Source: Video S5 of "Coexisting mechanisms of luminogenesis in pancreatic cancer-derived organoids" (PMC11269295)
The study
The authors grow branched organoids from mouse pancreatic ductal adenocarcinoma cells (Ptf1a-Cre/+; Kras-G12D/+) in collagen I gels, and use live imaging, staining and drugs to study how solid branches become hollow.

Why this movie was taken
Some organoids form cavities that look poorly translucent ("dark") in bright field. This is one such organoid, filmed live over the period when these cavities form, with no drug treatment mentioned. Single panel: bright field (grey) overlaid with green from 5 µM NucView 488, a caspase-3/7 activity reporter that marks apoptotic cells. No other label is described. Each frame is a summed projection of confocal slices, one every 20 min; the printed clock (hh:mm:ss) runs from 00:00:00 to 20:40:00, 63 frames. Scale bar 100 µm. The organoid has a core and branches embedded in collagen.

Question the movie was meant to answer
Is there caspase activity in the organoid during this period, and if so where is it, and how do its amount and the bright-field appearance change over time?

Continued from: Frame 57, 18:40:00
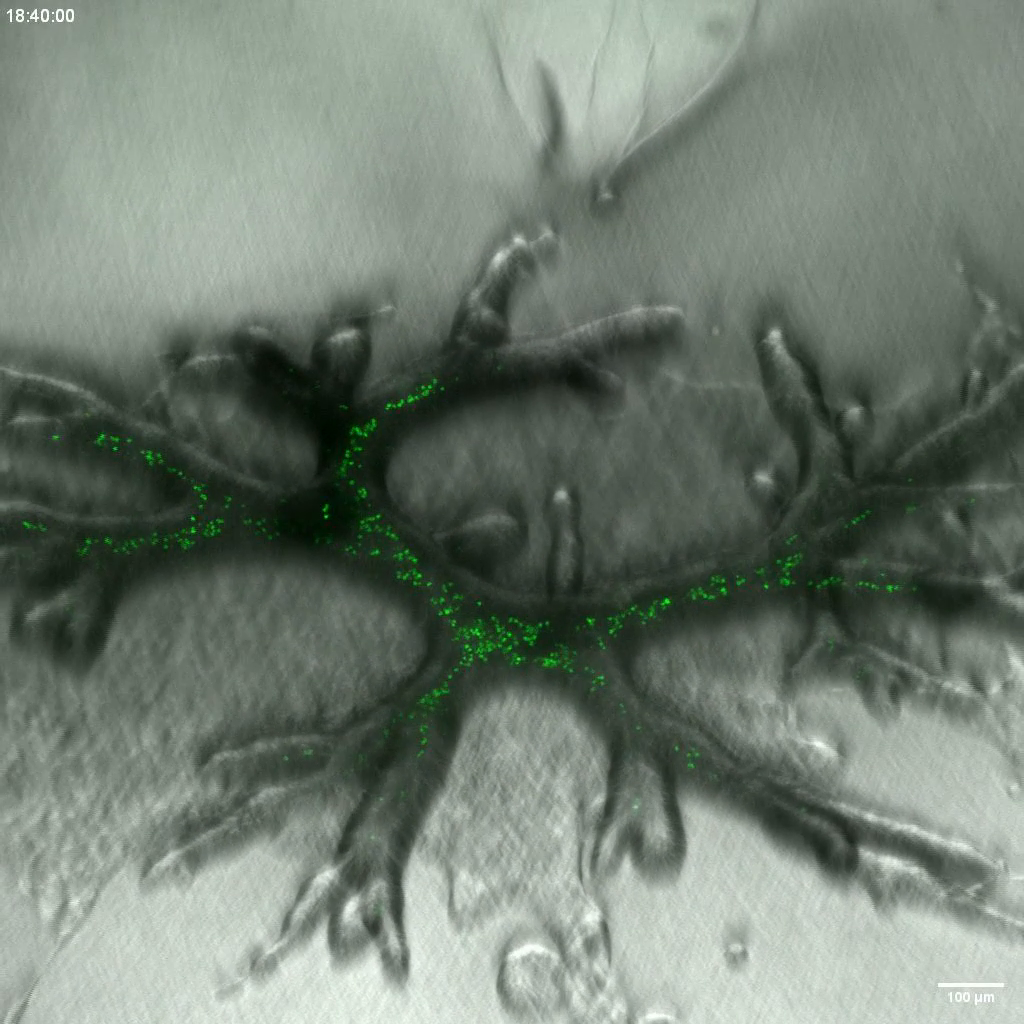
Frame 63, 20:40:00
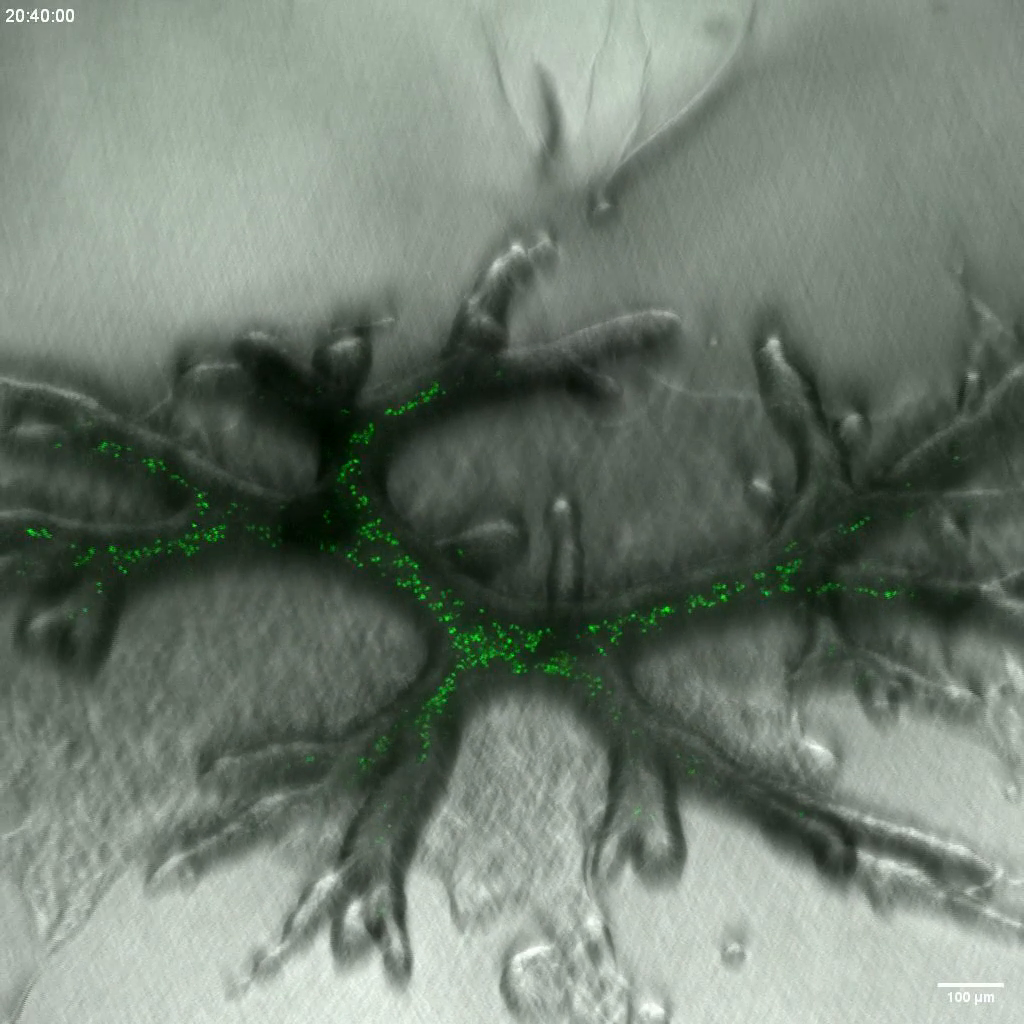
Apoptosis ends the movie still building along the inner axes of the core and proximal trunks. The strongest gains are at the base of the lower left trunk, where labelled nuclei pack into a thick file and extend into its adjoining side branch, and in the lower left-hand cord; each gains by about half. From about 19:20 a few cells also label in the short branch below that cord. The cluster along the lower right trunk dims, and the pair in the dark left hub fades over roughly an hour; it probably left the imaged depth or was dimmed by the opaque tissue.

Over 20 hours the labelled area has grown about fivefold, asynchronously and mostly sparing the tips. Over the same time the core axis has darkened by about a quarter and the left hub by nearly half, while the gel just below the core has barely changed. Rising death together with falling translucency fits corpses collecting where a dark cavity would form. It does not prove that death hollows the cords: label-poor tissue also darkened, thickening would absorb light too, and bright field alone cannot separate a debris-filled cavity from thick solid tissue.

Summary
Kras-mutant pancreatic cancer cells form a branched organoid in which cells along the middle of the core and trunks activate caspase-3/7 and die, while most tips stay unlabelled. Freed NucView dye stays on DNA, so the signal combines new deaths with retained corpses. At 00:00:00, sparse labelled nuclei already lie along the core, proximal trunks and left-hand branches. By 05:20:00 the core clusters are denser, and labelled files run along the left-hand cords and curved neck. Total signal then changes little until about 09:40:00, when it starts to climb faster. By 10:40:00 death is evident in the upper trunk and a right-hand branch. By 16:00:00 the right-hand trunk carries a nearly continuous file, and by 20:40:00 the lower left trunk base is densely labelled. Some distal groups brighten and fade, through clearance, fragmentation or changing imaged depth. Meanwhile the core, left hub and proximal trunks gradually darken. Inner cells probably die asynchronously where matrix contact, oxygen or survival signals are poor; the movie does not identify the trigger. No clear lumen is visible.

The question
Yes, caspase activity is present throughout. It runs along the axis of the core and proximal trunks, inside a largely unlabelled rim of tissue, and later reaches some branches. The labelled area grows about fivefold, gradually and unevenly; compare 00:00:00, 10:40:00 and 20:40:00. The movie answers this part clearly, although projection and drift limit counting and exact depth. Bright field changes too: the core axis darkens by about a fifth by 10:40:00 and a quarter by the end, while the gel just below it loses only a few percent. Darkening therefore accompanies the rising signal. The match is loose in space, because some label-poor tissue darkens as well. In the study's own movie of a dark-cavity branch, dark mottled material likewise collects along the axis over about a day. The pattern fits corpses filling poorly translucent cavities, but cavity opening is not resolved and causation is untested.

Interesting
1. The darkest tissue is not the most labelled. The left hub loses nearly half of its already low brightness with almost no label, and a stretch of one right-hand branch turns into a sharp-edged dark segment from about 08:00:00, just where a file of dying cells ends. Opacity may reflect older debris, thickening or a cord turned along the optical axis, or it may hide the dye. The mismatch is clear; its cause is uncertain. Clearing and sectioning, with cleaved caspase-3, DNA and apical markers, would distinguish these.

2. The long upper branch shortens by very roughly 60 µm and its tapered tip becomes blunt between 05:20:00 and 20:40:00. Invasion may be giving way to retraction; in such organoids, leading cells retract their protrusions and tips round into buds during a contractile thickening phase (PMC9445099). I am moderately sure of the shape change, since tilt could contribute. Membrane-labelled 3D imaging with collagen tracking, with and without myosin inhibition, would test this.

3. A separate body below the lower trunks becomes rounder and widens from about 70 to 110 µm by 16:00:00, when it touches neighbouring tissue, without visible caspase label. It could be a swelling cyst or a branch growing along the optical axis. I have low confidence in either; z-stacks and lumen staining would decide.

